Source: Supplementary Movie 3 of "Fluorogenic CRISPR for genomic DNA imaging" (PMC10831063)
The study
The authors build a CRISPR-based label for chosen DNA sites in living human cells and compare it with existing CRISPR labels, including for following how chromosome sites move.

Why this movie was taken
It is one of three movies (2 to 4) that film Chromosome 3 with different labels; this one uses the conventional label. A living cell, U2OS (human bone osteosarcoma) according to the main text, expresses dCas9 fused to GFP (green) and a guide RNA targeting a repetitive region of Chromosome 3. The GFP is always fluorescent, whether or not it is bound to the target. Single panel, spinning-disk confocal, 128 images 117 ms apart (about 15 s), shown at 20 frames/s. The file opens with a title card laid over the image, so not every frame is a new time point; the last frame is stamped 15 sec. A scale bar is drawn but its length is not given for this movie.

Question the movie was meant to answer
How do the labelled Chromosome 3 sites move, if at all, over some seconds, and how does the GFP signal look at these sites and elsewhere in the cell?

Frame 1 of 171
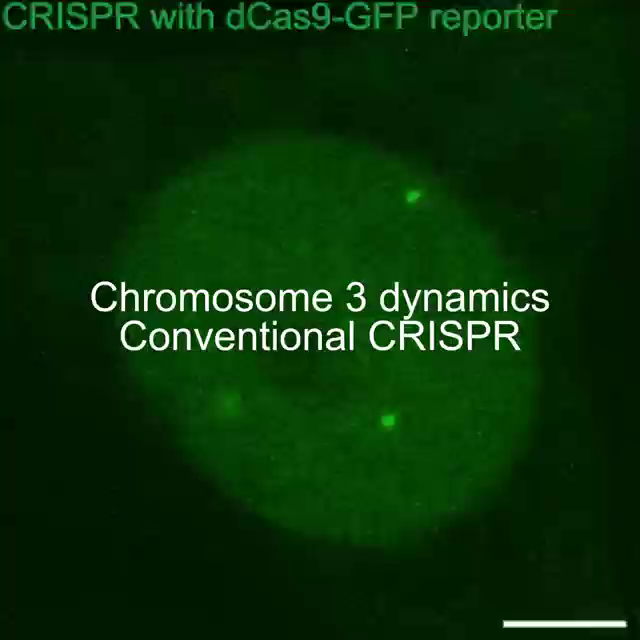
The system is the interphase nucleus of a living U2OS cell, in which dCas9-GFP, a Cas9 that binds DNA without cutting it, is directed by a guide RNA to a repeated sequence on Chromosome 3. Many dCas9 molecules can bind along one repeat array, so each array stands out as a focus. Because the GFP fluoresces whether bound or not, the foci must be seen against every unbound or searching dCas9 molecule. In living nuclei generally, such loci jiggle with thermal and ATP-dependent chromatin motion, held back by the polymer they belong to and sometimes by tethering to the lamina or nucleolus. The movie asks how far these sites move in about 15 s.

At the start, dCas9-GFP fills the oval nucleus and leaves the cytoplasm much dimmer, as expected for a nuclear-targeted protein. Two compact foci, one near the nuclear edge and one deeper inside, are probably separate Chromosome 3 copies. A third, dimmer patch on the opposite side of the nucleus is about one and a half times as wide. The movie's caption counts three labelled Chromosome 3 loci, so it is most likely the third copy lying out of focus, although one image cannot exclude a non-specific accumulation. A weakly labelled area in the interior, partly under the title, may be a nucleolus excluding dCas9. One frame says nothing yet about motion.

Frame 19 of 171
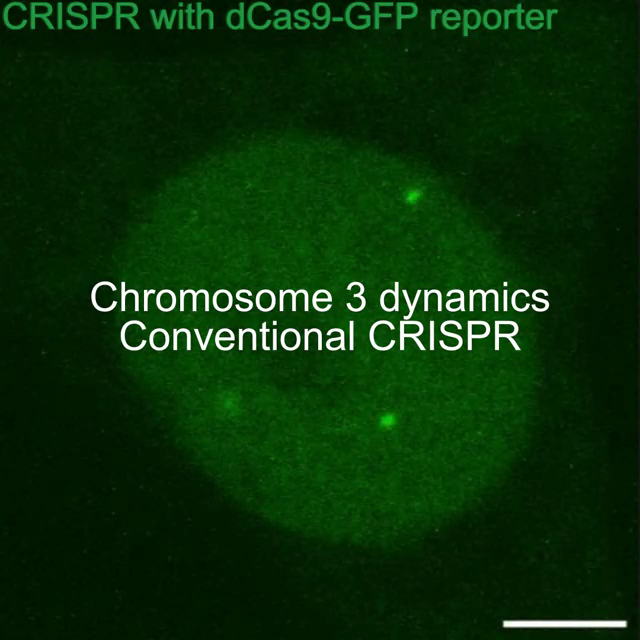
The nucleus shows no biological change here, and the stillness should not be read as chromatin being immobile. Both compact Chromosome 3 foci, the fainter third patch and the nuclear outline keep their places because the title stretch holds a single time point. The file has 43 more frames than the 128 recorded images, and the finer grain that appears is the video encoding sharpening that one image, not dCas9-GFP redistributing.

The sharper view does make the focus near the nuclear edge look slightly elongated, whereas the interior one is rounder. An elongated focus could be a repeat array lying partly extended, or two replicated sister copies lying close together, but at this size it could equally be blur or noise. The third patch stays dim and diffuse, as an out-of-focus locus would, but a held image cannot test that.

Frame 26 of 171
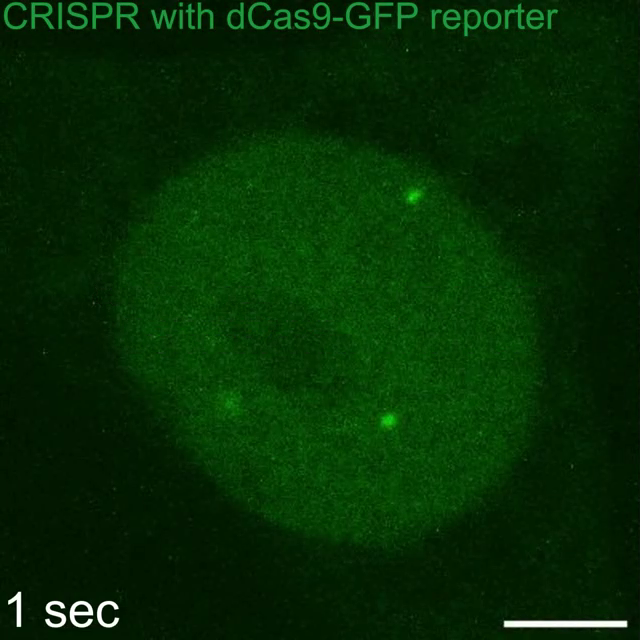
The chromatin has had almost no time to move: this first view without the title still carries essentially the opening image, so the two compact Chromosome 3 foci and the nuclear outline being in place says nothing yet about how constrained the loci are. The clock reads 1 sec only because it rounds up from the start. The edge focus still looks elongated in the same direction.

With the title gone, the nuclear interior shows no further compact focus, and the weakly labelled area proves to be a broad, irregular region, probably a nucleolus. In other work, dCas9-GFP lacking guide RNA tends to collect in nucleoli (PMC13127363); its depletion here would fit dCas9 mostly loaded with guide, though this movie has no control for that. It also makes nucleolar accumulation a less likely source of the dim third patch, leaving an out-of-focus locus plausible. The remaining nuclear haze is dCas9-GFP not concentrated at the arrays.

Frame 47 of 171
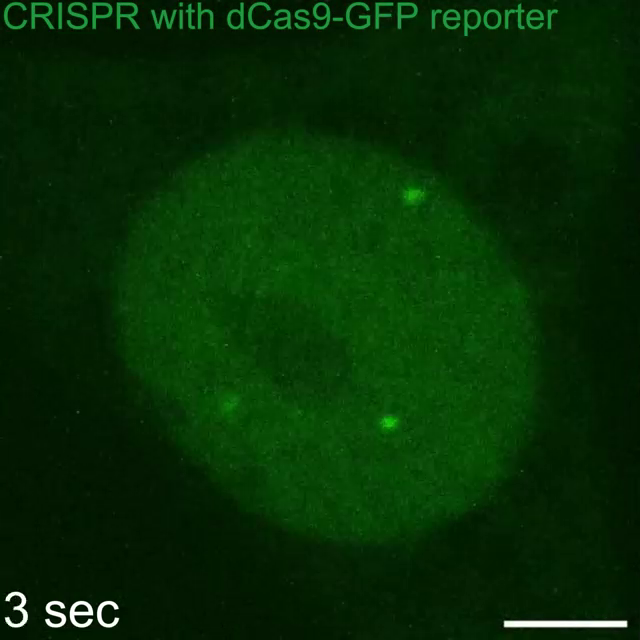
Chromatin now shows its confinement in clearly live time: over about two seconds, both Chromosome 3 foci stay within a fraction of a spot's width of where they were. The edge focus barely shifts, while the interior one settles about a fifth of a spot's width from its start, with the nuclear outline still. If this nucleus is a typical 15-20 µm long, a spot is about 0.4-0.55 µm wide and that shift is about 0.1 µm, the scale of the usual jiggle of chromatin loci over seconds in other work. The arrays are therefore confined but not immobile.

The edge focus changes outline from exposure to exposure, its tilt at the opening giving way to a broader, flatter shape. Taken over the whole interval, though, it stays slightly longer than wide, more so than the interior focus. Single-exposure shapes are mostly noise, while a partly extended array, or two close sister copies, remains possible.

The third patch dims and recovers in the same spot, which would suit a locus wobbling at the edge of focus, but the change is close to image noise. dCas9-GFP remains depleted from the probable nucleolus, and the nuclear haze persists.

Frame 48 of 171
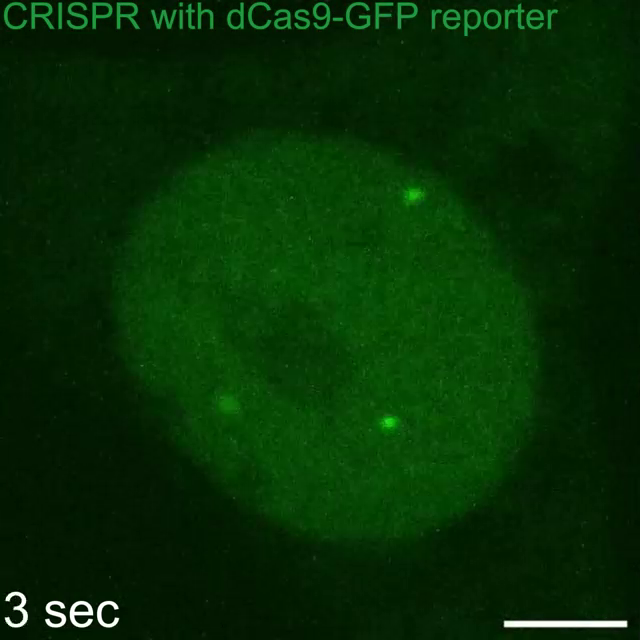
The Chromosome 3 arrays hold their positions over this single step of about 117 ms: both compact foci stay in place, and the nucleus and probable nucleolus are unchanged. Chromatin loci in other work move only tens of nanometres or so in this time, too little to resolve here.

The step is still useful as a noise baseline. The edge focus looks slightly more compact and the third patch rounder and a little clearer, within one exposure. An array is unlikely to refold that fast, so this flicker supports reading the earlier shape changes as mostly noise. The patch's earlier dimming and recovery is likewise weak evidence for a locus wobbling through focus.

The haze remains smooth apart from changing grain. Unbound or briefly searching dCas9-GFP can probably cross a micrometre or so in one interval, blurring into background, whereas dCas9 on a matched target typically stays bound for minutes or longer, keeping the foci steady.

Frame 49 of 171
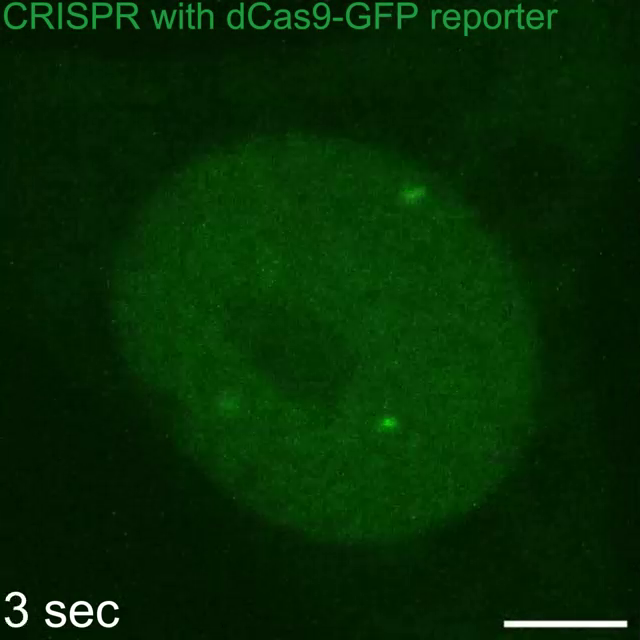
The Chromosome 3 arrays again hold their places over one 117 ms step, and the nucleus keeps its outline, so there is no resolvable chromatin movement. What changes is brightness: the nuclear haze dims by about an eighth throughout, the cytoplasm and the interior focus dim with it, the edge focus becomes fainter and flatter, and the third patch fades into a smudge.

A drop across the whole cell this fast is unlikely to be dCas9-GFP leaving the nucleus, since a protein this large crosses the envelope far more slowly and would have brightened the cytoplasm; one exposure should also bleach very little. A fluctuation in illumination or video encoding is likelier. Nor should the dimmer foci be read as dCas9 letting go. The edge focus spreads as its peak falls, so its total signal hardly changes, and in other work dCas9 stays on its target for hours (PMC12805899).

The third patch's flicker in such a step therefore says little about a locus wobbling through focus.

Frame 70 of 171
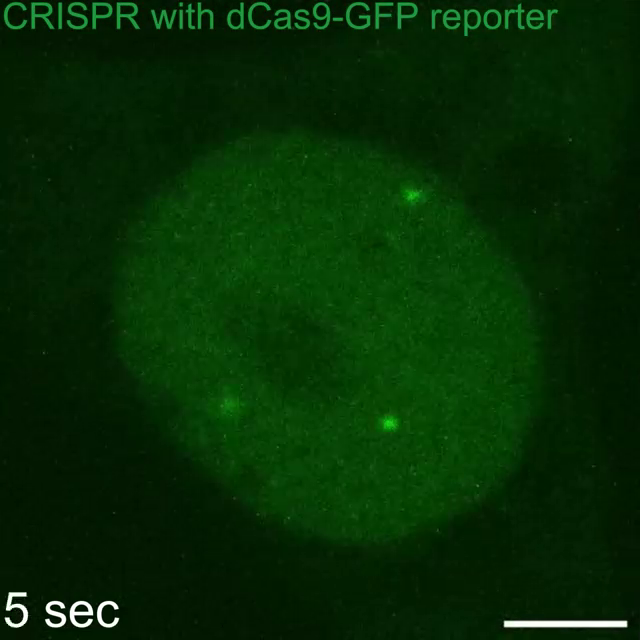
Chromatin keeps the Chromosome 3 arrays confined through another two seconds or so. Both compact foci wander by less than a spot's width around their earlier places, and their separation is essentially unchanged, so neither the nucleus turning nor one locus drifting relative to the other is evident. Freely diffusing particles would tend to spread farther as time lengthens; the lack of visible spread suits loci held by their own chromatin fibre. Whether the edge array is also tethered to the lamina cannot be told, since the interior one is just as confined.

The edge focus alternates between tilted and compact outlines, but across the interval it keeps the same slight elongation, so no refolding is implied. The third patch has regained contrast in the same place. This recovery supports the view that the earlier dimming was not dCas9-GFP letting go. The patch's persistence fits an out-of-focus locus, though it still does not prove one. dCas9-GFP remains depleted from the probable nucleolus, and once the brief dip has recovered its haze fades by only about 5%.

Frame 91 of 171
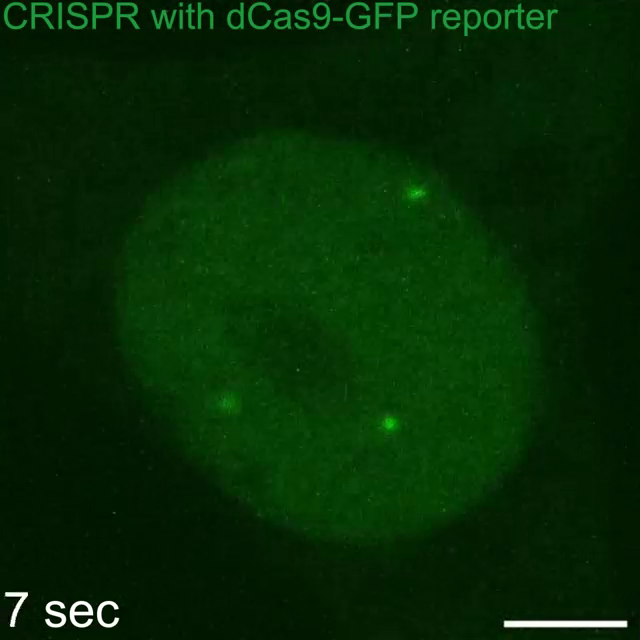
Chromatin lets the edge array make a small but real step: by 6-7 sec it lies about a quarter of a spot's width nearer the nuclear border than at 5 sec, and it stays there. The interior focus shifts much less and the nuclear outline hardly at all, so this is local motion and not the whole nucleus sliding. If the nucleus is 15-20 µm long, the step is roughly 0.1 µm, the usual scale of chromatin jiggling, so it does not by itself imply transport or tethering.

The third patch shows the clearest change. It starts diffuse, sharpens smoothly over about a second until around 6-7 sec it is as narrow as the compact foci and well above its earlier brightness, then blurs again in nearly the same place. The interior focus keeps its width throughout, so a shift of the whole focal plane is unlikely. This is best explained by a third Chromosome 3 locus moving briefly into the focal plane and out again. dCas9-GFP escaping and rebinding is less likely, given its long residence on matched targets in other work.

The nuclear haze fades by about a tenth, as bleaching would cause, and the probable nucleolus stays poor in dCas9-GFP, with no redistribution.

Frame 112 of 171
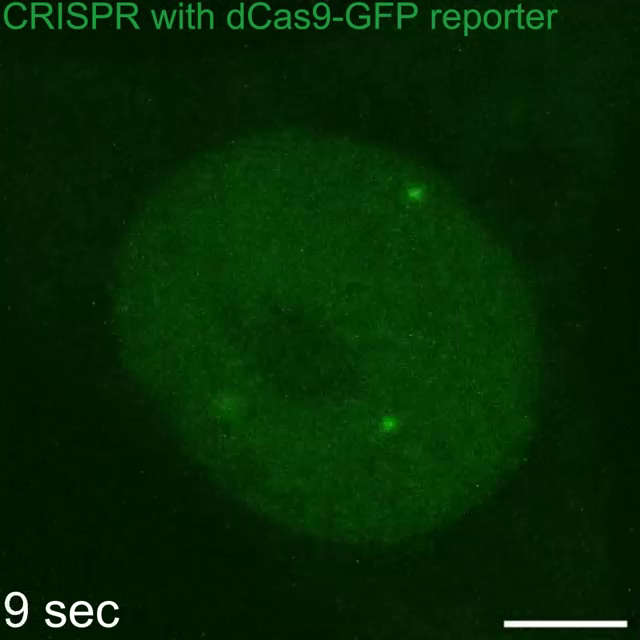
Chromatin keeps the Chromosome 3 arrays on their short leash through two more seconds. The edge focus's small step toward the nuclear border, made by 7 sec, does not grow; the array gives back a little of it but keeps most, while the interior focus stays within a small fraction of its width. A locus carried in one direction should have kept going, so the step reads better as local chromatin jiggling than as the start of transport.

The third patch stays in place but fades back to a broad, faint patch by 9 sec, losing far more contrast than the surrounding haze. It thus returns to the look it had before it sharpened around 6-7 sec, as expected of a locus moving back out of the focal plane. The interior focus does not blur with it, so the nucleus as a whole probably did not shift in depth.

dCas9-GFP still fills the nucleoplasm and remains depleted from the probable nucleolus, with no sign of redistribution, though its haze is another 7-8% dimmer, probably from bleaching.

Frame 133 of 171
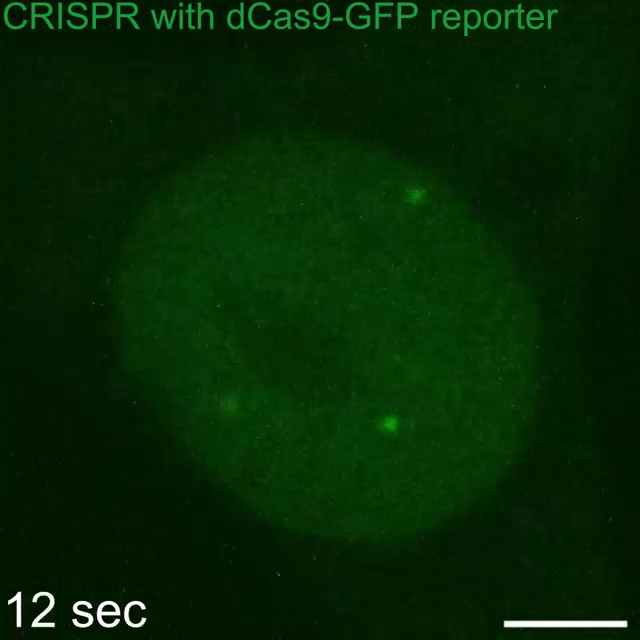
Chromatin still confines the Chromosome 3 arrays as the record nears 12 sec: both compact foci end within a small fraction of a spot's width of their 9-sec places. The edge focus moves a little farther out and partly back, always staying nearer the nuclear border than in the first five seconds, so its outward displacement is lasting but not progressive.

The edge focus ends fainter and more ragged, losing about a quarter of its peak while the nuclear haze loses a tenth and the interior focus little more. A slight local shift out of the focal plane would do this, as would noise added to bleaching; dCas9 leaving one array while another keeps its signal is less likely. The third patch tightens briefly at about 10 sec, but not as sharply as around 6-7 sec, and its changes bear no consistent relation to those of the edge focus, so the two sites need not be responding to one shift in focus.

The gradual dimming of the haze fits bleaching. The interior array keeps its contrast above it, so nothing suggests that dCas9-GFP is generally leaving its targets, and the probable nucleolus remains depleted.

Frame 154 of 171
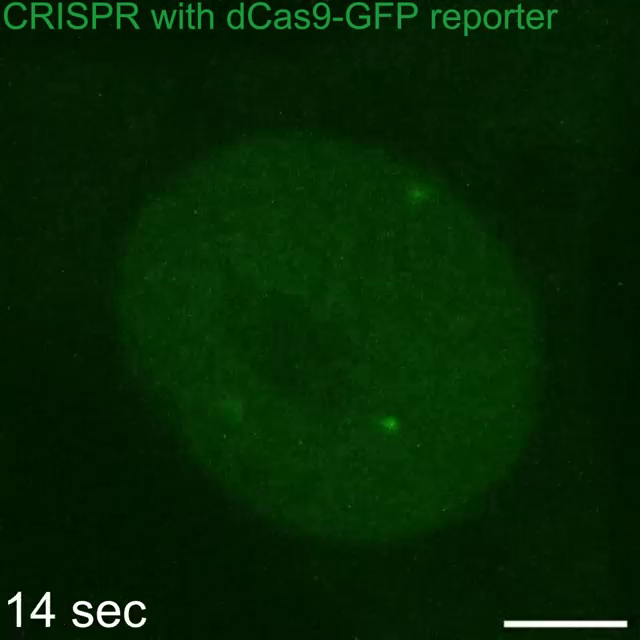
Chromatin still holds the Chromosome 3 arrays on the same short leash at 14 sec. The interior focus is essentially where it was at 12 sec, and the edge focus stays within a fraction of its width, although it has slid slightly along the nuclear border, by about a sixth of a spot's width. Confinement now covers nearly the whole record without either locus wandering off. Longer, slower chromatin movements over minutes remain untested.

The edge focus and the third patch end faint together while the interior array remains compact. The edge focus has again lost more than the haze, so bleaching alone does not explain it; lying slightly out of the focal plane would, and noise adds to it. The patch's centre seems slightly displaced, but it is too blurred at this point to count as locus motion.

The nuclear haze is about a tenth dimmer again, and its steady fall since about 4 sec, by roughly a third in all, points to cumulative bleaching of dCas9-GFP and not flicker. The haze still fills the nucleoplasm and spares the probable nucleolus, and it limits contrast most at the weaker sites.

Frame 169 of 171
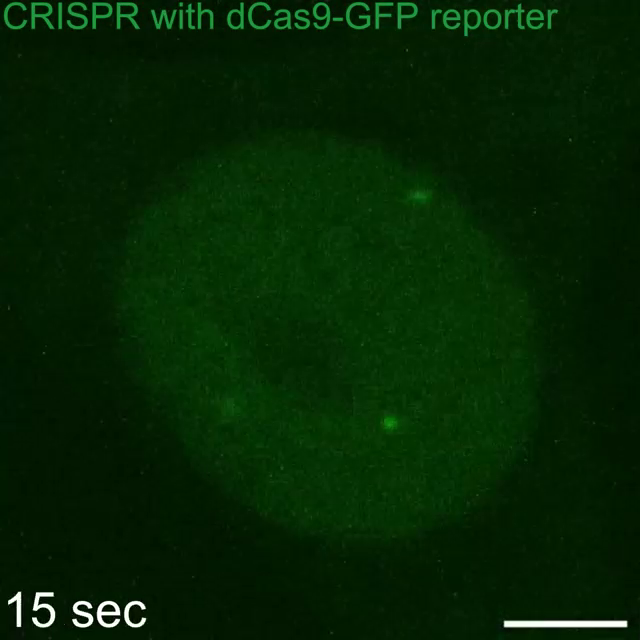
Chromatin keeps the Chromosome 3 arrays confined to the end of the 15-sec record. Both compact foci finish within a fraction of a spot's width of their 14-sec places. Over the whole sequence the edge focus has nevertheless moved by about a third of a spot's width, partly toward the nuclear border and partly along it, and the interior focus by about a quarter, most of that in the first few seconds. The nuclear outline moved much less, so these are local displacements, probably thermal and ATP-driven motion held back by the chromatin fibre.

The edge focus passes from compact to flat and faint in the last exposures, but across this interval it regains some of its contrast while the haze goes on fading. That recovery suits a locus moving in depth better than lasting loss of dCas9, and its average shape is unchanged, so array unfolding or sister-copy separation is not supported.

The third patch stays dim and diffuse; its centre lies a little to one side of its opening place, by a small fraction of its blurred width. The interior array remains compact, consistent with stable dCas9 occupancy, while the always-fluorescent nuclear pool, though bleached, keeps the weaker sites low in contrast.

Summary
DCas9-GFP, guided to a Chromosome 3 repeat, gathers many copies on each array, so the array appears as a focus above unbound or searching protein. Two compact foci, one near the nuclear edge and one deeper inside, and a dimmer third patch persisted from the title frame to 15 sec. The opening frames were one held image.

Chromatin kept the sites local throughout, and the nucleus neither rotated nor slid by more than about a twentieth of a spot's width. The interior focus shifted by about a quarter of a spot's width, mostly by 5-6 sec, and then stayed. The edge focus held its place to 5 sec, stepped toward the nuclear border by 6-7 sec, kept most of that step, and later slid a little along the border, ending about a third of a spot's width from its start. The third patch sharpened around 6-7 sec until it was as narrow as the other foci, then blurred again.

dCas9-GFP filled the nucleoplasm but stayed depleted from the probable nucleolus. Its haze lost about 40% of its signal between 3 and 15 sec. The cytoplasm and the interior focus faded by similar fractions, which points to bleaching and not to redistribution or release.

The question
Largely answered. The Chromosome 3 sites showed confined, sub-spot motion over about 15 sec, with no long-range travel (frames 47, 70, 91, 112 and 169). If the nucleus is 15-20 µm long, net displacements were about 0.1-0.2 µm. The interior site's displacement levelled off with time, whereas the edge site's went on growing slowly. The scale bar's length is not given, so I give no diffusion rate from this movie; the study's own fit for this label is about 0.002 µm²/s, with similar confinement for all three labels.

For the signal, GFP marks compact sites but also fills the nucleus, sparing the probable nucleolus and leaving the cytoplasm much dimmer (frames 47 and 70). This background limits weak sites, and by frame 169 the edge focus and third patch are hard to define.

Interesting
1. The edge locus may be somewhat more mobile than the interior one over many seconds, although both jiggle alike over a second or less. Local chromatin state could cause this, or a slight outward bulge of the envelope beside it; lamina tethering would predict less movement, not more. Confidence is low, with one locus of each kind. Three-dimensional tracking of many loci with a lamin marker, correcting for nuclear motion, would test it.

2. The third patch sharpened and brightened for about a second while the interior focus kept its width. It is very probably a third Chromosome 3 copy moving through the focal plane: the caption counts three loci, and the study's other two Chromosome 3 movies also show three. A z-stack, then DNA FISH on the same cell, would settle it.

3. dCas9-GFP was consistently about a fifth weaker in the probable nucleolus. This could mean that most dCas9 carries guide RNA, since guide-free dCas9-GFP tends to enter nucleoli in other work (PMC13127363). I am fairly sure of the depletion, but less so of its identity or cause. A nucleolar marker and a no-guide control, or a guide titration, would test both.

